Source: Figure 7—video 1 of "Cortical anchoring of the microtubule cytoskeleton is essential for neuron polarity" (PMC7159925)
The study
The authors use living C. elegans, mainly the highly branched sensory neuron PVD, to study how microtubules are organised in axons and dendrites, using mutants of microtubule-associated proteins and motors.

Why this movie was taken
It tests the part played by motor proteins in microtubule behaviour. Anaesthetised L4 or young adult worms express tubulin fused to photoactivatable GFP (PA-GFP::TBA-1) in PVD. A 405 nm laser switches on the GFP in a small region of the dendrite; free tubulin can diffuse away, while tubulin built into microtubules stays marked. Greyscale, spinning disk confocal, one frame per second for at least 200 s; no clock or scale bar is visible in the frames supplied. Four stacked panels, top to bottom: unc-116(ce815[Lox]), kinesin-1 knocked out in the PVD lineage; unc-33(mn407), a CRMP mutant, with the same unc-116 knockout; unc-33 with klc-2(km11), a partial loss of kinesin light chain; unc-33 with unc-104(e1265), a kinesin-3 mutant. Anterior is probably left.

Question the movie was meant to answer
What happens to the photoactivated microtubule segment over time in each genotype, and do the genotypes differ?

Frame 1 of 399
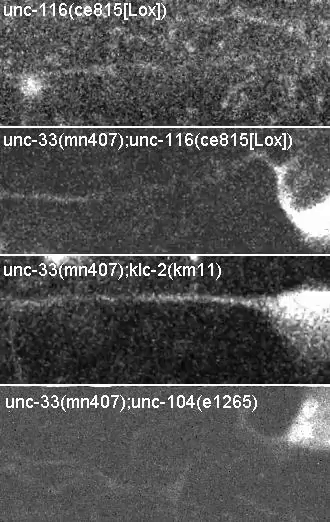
PVD is a sensory neuron whose long primary dendrites run along the body wall, and bundles of short microtubules inside them serve as tracks for motor transport. From other work, microtubules lie with their minus ends away from the cell body in PVD's anterior dendrite but with plus ends outward in its posterior dendrite (PMC7904166). In another C. elegans neuron, DA9, the minus-end-out dendritic order depends on kinesin-1 (UNC-116), which was proposed to slide one microtubule along another (PMC3591006). UNC-33/CRMP acts with ankyrin and UNC-119 to organise and anchor the array, so a poorly anchored array might be pushed bodily along the neurite.

The experiment marks one stretch of polymer and asks whether it stays, moves or fades, and whether that depends on kinesin-1, its light chain KLC-2 or the kinesin-3 UNC-104. Movement of the whole mark would mean transport of polymer; fading in place could mean subunit turnover or bleaching.

No dendrite yet carries a distinct marked segment, so the tubulin is probably still unactivated. The klc-2 double mutant's dendrite is a faint, continuous process meeting a saturated body that is probably the PVD soma; similar bright bodies lie beside the other two double mutants. The remaining neurites are barely above background, and this faint signal probably combines unactivated PA-GFP leak and autofluorescence. Motion cannot be judged from one frame.

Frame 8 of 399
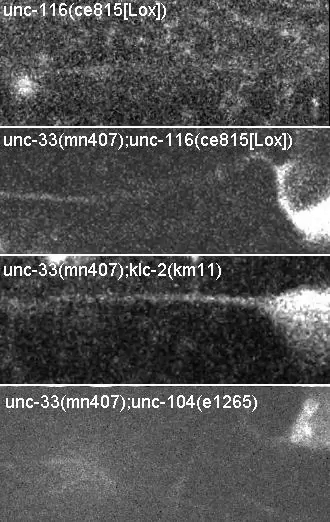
None of the four dendrites has yet gained a distinct bright stretch of marked tubulin, so these four seconds still give a baseline and no test of microtubule movement.

In the unc-33; unc-116 double mutant, the faint neurite keeps its visible end in the same place, with no net shift. In the klc-2 double mutant, the dendrite stays continuous while the presumed soma loses some of its saturated signal. Bleaching of already fluorescent PA-GFP or a small focus change would explain this better than microtubule loss within seconds.

In the unc-104 double mutant, a broad haze appears over the faint neurites by the end of the interval. It extends well beyond any one process, so it is not a tubulin segment; it may be stray light or autofluorescence from the activating laser, or a focus shift. The bright spot in the unc-116 single mutant shifts slightly, probably because the animal moved or the frames were realigned, so it cannot be read as transport.

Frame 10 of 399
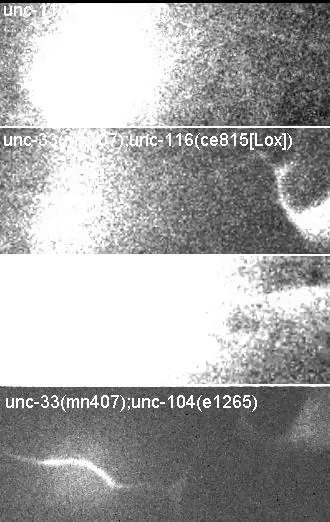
The PVD dendrite of the unc-104 double mutant now carries a marked stretch of tubulin, giving the experiment its first starting point for tracking polymer. PA-GFP::TBA-1 shines strongly along one curved length of the process, with a much fainter continuation on both sides. The bright core probably combines tubulin in microtubules with free dimers that have not yet diffused away; the dim flanks may be escaping dimers, weakly activated tubulin or earlier leak. The haze noted at frame 8 lay around this same stretch, which favours light from the activating laser.

The other three genotypes are apparently being activated now: glare floods the target region across and beyond the neurite, so it reports laser light, not tubulin. Their marks cannot yet be judged. The presumed soma of the unc-104 double mutant looks dimmer and blurred, more likely a focus or position shift than tubulin loss. No segment movement can be measured yet.

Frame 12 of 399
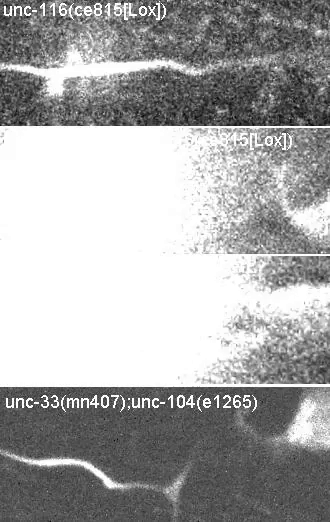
In the unc-104 double mutant, free photoactivated tubulin is probably spreading out of the marked stretch. Over about one second, the dendrite on both sides brightens, and signal now reaches a branch point on the side toward the presumed soma. Soluble dimers can diffuse a few micrometres in this time, and spread in both directions fits diffusion better than one-way polymer transport. The brightest stretch stays in place, presumably where microtubules hold marked tubulin. The presumed soma also returns to clearer view, supporting the earlier focus explanation, so refocusing may account for some of the newly visible neurite.

The kinesin-1 single mutant now has its starting mark: PA-GFP::TBA-1 fills a long length of dendrite, fading gradually toward one side. The bright body beside it was already visible before activation, so it is neighbouring fluorescent material and not a side branch. The mark's saturated signal cannot yet separate polymer from free dimers. Laser glare still hides the target region in the other two double mutants.

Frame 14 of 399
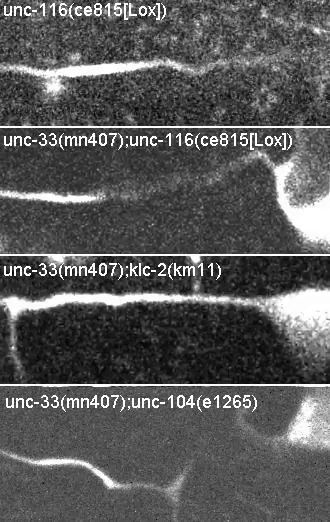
All four dendrites now carry marked tubulin, so the genotypes can be compared from here. With the laser glare gone, the unc-33; unc-116 double mutant shows a bright stretch of PA-GFP::TBA-1 ending fairly abruptly on the soma side, beyond which the neurite stays faint. That steep edge suggests much of the signal is already held in polymer, and it gives a good landmark for detecting sliding.

In the klc-2 double mutant, signal saturates most of the dendrite from a branch point almost to the presumed soma, and side branches are visible. Free dimers probably contribute, added to a process that was already fluorescent, so its mark has no clear edges yet.

The kinesin-1 single mutant's bright core stays put while its flanks dim, probably as free tubulin disperses; the glow around the neighbouring body also clears as the laser light ends. The unc-104 double mutant's core also holds position, with its branch point slightly dimmer. One second is too short to rule out slow transport.

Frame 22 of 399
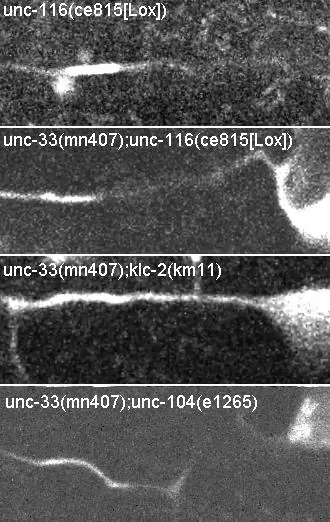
Free photoactivated tubulin is probably clearing from the dendrites, leaving the marked microtubules as shorter, better-defined segments. In the kinesin-1 single mutant this is clearest: over about four seconds the long tail on one side of the PA-GFP::TBA-1 mark fades and the core gains steep ends. The core shifts slightly, but the fluorescent material beside it shifts the same way, so the tissue probably moved and the polymer did not slide.

In the unc-33; unc-116 double mutant, the soma-side edge holds its place while the opposite flank dims, so the segment shortens by losing signal, not by travelling. The klc-2 double mutant's side branches and flanks dim around a stationary brighter stretch, and the unc-104 double mutant dims in place. Bleaching could contribute. No genotype yet shows directed movement, though slow transport remains possible.

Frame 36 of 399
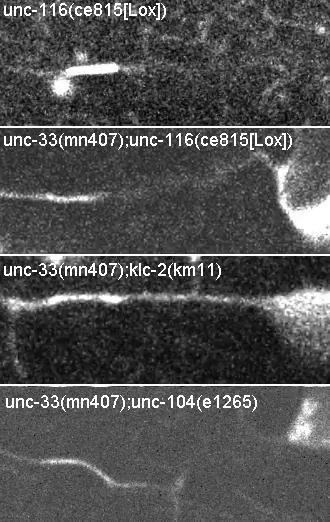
Much of the remaining free tubulin has probably left the marks over these seven seconds, so microtubule-bound PA-GFP::TBA-1 is now easier to follow. The klc-2 double mutant finally gains a usable segment: its side branches and the dendrite toward the presumed soma dim, leaving a stationary bright stretch with a fairly steep soma-side end. The kinesin-1 single mutant loses its faint tails while both ends of its core stay put, and the unc-33; unc-116 double mutant keeps its soma-side edge in place with slight dimming. Neither shows sliding.

The unc-104 double mutant is starting to differ. The front of its label, just past the bend, creeps toward the branch point while the rest of the mark dims where it lies and its rear hardly moves. A small group of poorly anchored microtubules beginning to slide toward the soma could do this without kinesin-3. The displacement is small and sits on a falling background of free tubulin, so continued advance is needed.

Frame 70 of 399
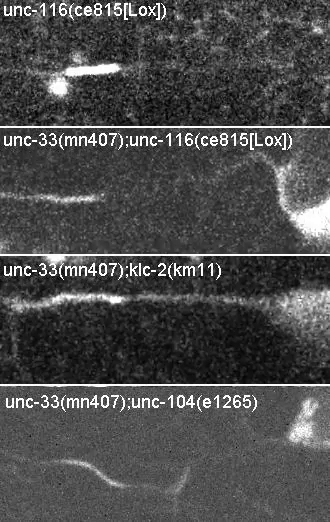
Microtubules in the unc-33; unc-104 double mutant now slide toward the presumed soma, and not all at once. Early in the interval a dim leading group of PA-GFP::TBA-1 separates from the front of the mark and crosses the stretch before the branch point in about ten seconds, leaving a dimmer gap behind it. Its arrival brightens the branch point and then the process rising from it, which bleaching cannot do. The main body stays near its place until the last few seconds, when its rear starts to advance. A group travelling as one piece fits transport of loosely anchored polymer, possibly by kinesin-1, better than diffusion of free tubulin.

The other three arrays stay put for these 17 seconds. The kinesin-1 single mutant keeps both segment ends, and the unc-33 double mutants with unc-116 or klc-2 keep their soma-side edges. In the klc-2 double mutant the presumed soma dims more than the mark, which favours bleaching, focus drift or loss of free tubulin over local microtubule disassembly. If the contrast holds, sliding in unc-33 mutants would need kinesin-1 activity, though no unc-33 single mutant is shown here.

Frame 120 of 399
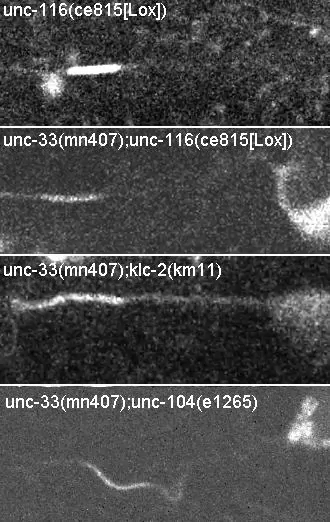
In the unc-33; unc-104 double mutant, the main microtubule bundle now slides toward the presumed soma, because both edges of the mark advance together. The trailing edge jumps off the far side of the bend within the first four seconds or so, about a third of the mark's length, and PA-GFP::TBA-1 fills part of the stretch before the branch point while the presumed soma stays put. Diffusion or bleaching would not shift both edges the same way. Progress is uneven: after the jump the mark creeps forward, then in the last five seconds both ends begin to slip back with the length unchanged. A whole bundle moving backward suggests the pushing force has lapsed or an opposing one has won. The neurite kinks more deeply at the branch as this happens, so compression of the neurite or local tissue movement may contribute.

The other three arrays still hold their edges. The kinesin-1 single mutant's segment barely moves, while its neighbouring body drifts the opposite way, so the two are probably separate structures. In the unc-33; unc-116 double mutant, segment and presumed soma dim together, favouring bleaching or focus drift over local disassembly. Stability without kinesin-1 or with reduced KLC-2 continues to support kinesin-1 as the driver of sliding.

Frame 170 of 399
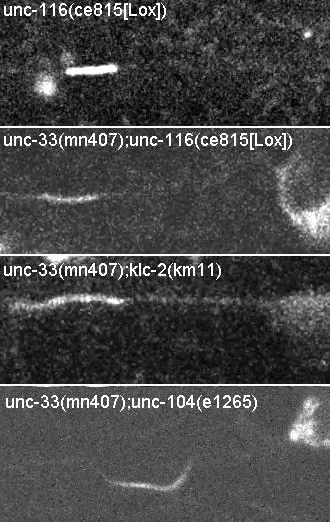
The microtubule bundle in the unc-33; unc-104 double mutant finishes its backward slip in about three seconds and then slides steadily toward the presumed soma. Over the next 22 seconds or so the trailing edge of the PA-GFP::TBA-1 mark moves down the slope and past the original bend, about two thirds of the mark's length, while label fills the gap before the branch point and climbs the process beyond it. The mark keeps nearly the same length and the presumed soma stays put, so tissue drift, bleaching or diffusion explains this poorly. The sharp corner at the branch also rounds out, perhaps because stiff polymer pushing through straightens the flexible neurite.

The other arrays do not slide. In the kinesin-1 single mutant, the neighbouring body and a distant spot drift together while the segment hardly moves, so tissue at another depth is probably shifting past the dendrite. The unc-116 and klc-2 double mutants keep their soma-side edges; the unc-116 mark dims slightly and the klc-2 mark keeps its brightness. Sliding without UNC-33 thus seems to tolerate reduced UNC-104 function but to need kinesin-1.

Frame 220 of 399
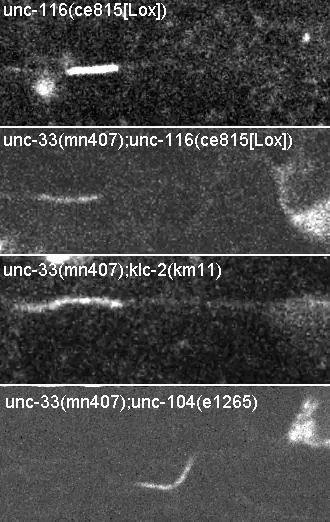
Microtubules in the unc-33; unc-104 double mutant still shift toward the presumed soma, but in a burst followed by a stall. Both ends of the PA-GFP::TBA-1 mark advance during the first ten seconds or so, the rear by about a quarter of the mark's length and the leading end a short way up the process beyond the branch point, and then both hold for most of the remaining time. The mark's length changes by only about a tenth, so the bundle still travels and stops largely as one piece, bent around the branch point. Resistance at the bend, or motors that push intermittently, would suit such pauses.

The other arrays hold position a little over 100 seconds after activation. The kinesin-1 single mutant keeps both ends of its segment, and the unc-33; unc-116 and klc-2 double mutants keep their soma-side edges. The klc-2 mark stays as bright as before while its presumed soma keeps dimming, so its labelled polymer is not visibly disassembling. The contrast continues to favour kinesin-1, with its light chain, as the driver of sliding.

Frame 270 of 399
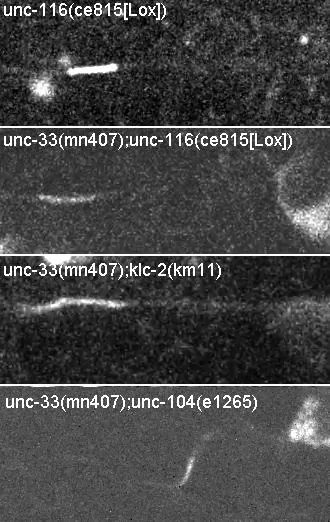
Microtubules in the unc-33; unc-104 double mutant resume sliding toward the presumed soma after the near-stall. The trailing edge of the PA-GFP::TBA-1 mark jumps by about a third of the mark's length in roughly five seconds, rounds the branch-point bend by the middle of the interval, then slows and almost stops. The leading end of the bright core hardly advances, so the core shrinks to less than half its length as its rear catches up. Dim label extends early along the process beyond the bend and curves toward the soma. The polymers therefore probably move at different speeds, a sparse leading group spreading ahead of a denser rear. The label that can be followed along the neurite falls by about a third, so polymer leaving focus, bleaching or turnover also adds to the shortening.

The kinesin-1 single mutant's mark stays anchored. The unc-33; unc-116 segment fades slightly at both ends without travelling. In the klc-2 double mutant, a brief sideways jump is shared with the neighbouring bright body, so the tissue moved. Its soma-side edge ends marginally nearer the soma, within the flicker, so very slow sliding on residual kinesin-1 activity cannot be excluded.

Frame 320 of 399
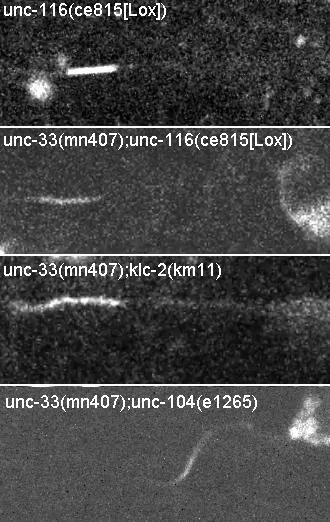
In the unc-33; unc-104 double mutant, the trailing microtubules stall just past the branch-point bend, while marked polymer probably spreads along the process ahead of them. The rear of the PA-GFP::TBA-1 mark makes no net advance over these 25 seconds. The signal drops by about half along the whole visible mark for a few seconds near the start, then recovers, and ends as a slightly longer, more even stretch climbing from the bend, with faint label arching toward the presumed soma. Faster leading microtubules pulling away from a held rear would fit this. A drop and recovery along the whole mark points to a focus change, however, and the arch near the soma appears across a dark gap, so some of the apparent spreading may be label coming into view.

The other arrays show no soma-ward sliding. The kinesin-1 single mutant's segment drifts slightly along with its neighbours. The unc-33; unc-116 mark keeps its brightness and moves slightly away from the soma, by less than a tenth of its length, the opposite of sliding in the unc-104 double mutant. In the klc-2 double mutant, the earlier marginal soma-ward gain is not sustained, weakening the case for slow residual sliding.

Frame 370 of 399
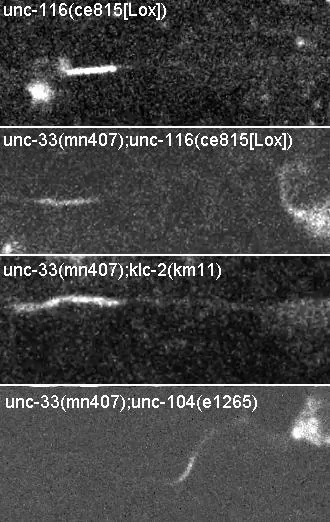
The trailing label in the unc-33; unc-104 double mutant extends back around the branch-point bend and then recovers, so transport makes no net progress over these 25 seconds. The rear of the PA-GFP::TBA-1 mark retreats for about 13 seconds, by roughly a third of the original mark's length, then returns near to where it began; the presumed soma shifts by only about a tenth of that distance. The leading label shows no matching retreat and still arches faintly toward the soma. Total label along the neurite rises by about a third as the rear extends back and falls again as it returns, so label coming briefly into focus behind the bend explains much of this. A motor-pushed bundle recoiling against resistance at the bend remains possible, but the front does not move back with the rear. The mark ends dimmer than at its mid-interval peak.

The kinesin-1 single mutant's segment holds both ends. The unc-33; unc-116 and klc-2 double mutants' marks show only small shifts within flicker or tissue drift. Their arrays still show no sustained sliding, even with UNC-33 lost.

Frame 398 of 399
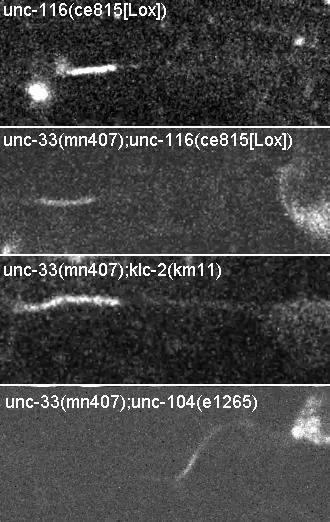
Trailing microtubules in the unc-33; unc-104 double mutant remain stalled just past the branch-point bend for these last 14 seconds. The rear of the PA-GFP::TBA-1 mark edges forward and back with little net advance, while its dense core ends dimmer and more even, and label still climbs from the bend and arches faintly toward the presumed soma. Leading polymers may be spreading slowly from a held rear, but the arch's brightness flickers, so focus and bleaching could account for this.

The other three marks stay within about a tenth of their length of where they were activated just over three minutes ago. Their persistence as bounded segments shows that much of the labelled tubulin sits in long-lived polymer; the klc-2 mark is no dimmer now than one minute into the movie. Over the whole movie, sustained soma-ward sliding appears only in the unc-33 mutant whose kinesin-1 genes are not mutated, which supports kinesin-1 with KLC-2 as the driver. In the kinesin-1 single mutant, neighbouring structures drift past the mark by nearly half its length, so position there is judged against a moving background. One neuron per genotype, no unc-33 single mutant here and possible residual UNC-104 activity limit that conclusion.

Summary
PVD's dendrites contain microtubules that serve as transport tracks. From other work, UNC-33/CRMP helps anchor this array, and kinesin-1 can slide microtubules along one another. Each recorded second occupies two frames, so the movie covers about 199 s. Laser activation marked PA-GFP::TBA-1 in all four dendrites by about 7 s (frame 14). Over the next ten seconds or so, tails and side branches dimmed, probably as free tubulin diffused away, leaving segments rich in labelled polymer.

In the kinesin-1 single mutant and the unc-33 double mutants with unc-116 or klc-2, these segments stayed within about a tenth of their length of their starting place to the end. In the unc-33; unc-104 double mutant, a small leading group left the mark at about 18 s and reached the branch point by about 29 s; the main bundle followed from about 32 s. It slipped back as a whole at about 55–63 s, then its rear passed the original bend by about 85 s and the branch point by about 125 s, in bursts and pauses. It then stalled while faint label arched toward the soma. Kinesin-1 is the likely driver of this sliding.

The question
The genotypes differ. Marked microtubules stay put when unc-116 is knocked out, with or without UNC-33, and when unc-33 is combined with klc-2. In unc-33; unc-104, they move toward the presumed soma: comparing frames 14, 36, 58, 80, 170 and 250 shows label leaving the activated stretch and climbing beyond the branch point, while frame 398 shows the other marks near their starting places.

The same paper's companion movie (Figure 6—video 2) supplies controls missing here: the wild-type mark stays in place for over three minutes, and the unc-33 single mutant's label moves toward the soma within about a minute. Together these support a need for kinesin-1 and KLC-2, and show that sliding tolerates the unc-104 mutation. With one neuron per genotype and no shared scale, they cannot show whether UNC-104 affects speed. Dynein, which drives soma-ward microtubule flow in cultured vertebrate neurons (PMC9635824), is not tested. In the kinesin-1 single mutant, neighbouring structures drift past the mark by nearly half its length, so if frames were aligned on the mark, slow movement relative to tissue could be hidden.

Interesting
1. Sliding is intermittent and can reverse. Both ends of the unc-104 double mutant's mark slip back together around frames 110–126, at constant length, before advancing again; lapsing or opposing motor force, or resistance from the kinking neurite, could explain this. The later retreat (frames 320–346) coincides with brightening along the neurite and is probably largely a focus effect. Confidence: moderate for pauses and the early reversal, low for the late one. Test: z-stack imaging, comparing straight and branched stretches, with dynein reduced.

2. Microtubules in one mark can separate and move at different times. A leading group breaks away around frames 34–58 while the main bundle waits; the unc-33 single mutant's mark in the companion movie also splits. This might reflect differences in microtubule length, crosslinking or number of attached motors. Confidence: moderate to high for separation, low for cause. Test: activate two narrow marks and track both, alongside a non-activated membrane marker.

3. Marked segments remain bounded for over three minutes even without UNC-33 when kinesin-1 function is also impaired, and the klc-2 mark hardly fades after the first minute. Stable polymer may therefore not need UNC-33, and other tethers or simple lack of force could hold it still. The klc-2 result is notable because light chains are dispensable for kinesin-1's role in dendritic microtubule polarity in DA9 (PMC3591006). Confidence: high for persistence in these neurons, low for the cause. Test: restore kinesin-1 acutely, or remove candidate anchors such as ankyrin or UNC-119, and measure movement and turnover.

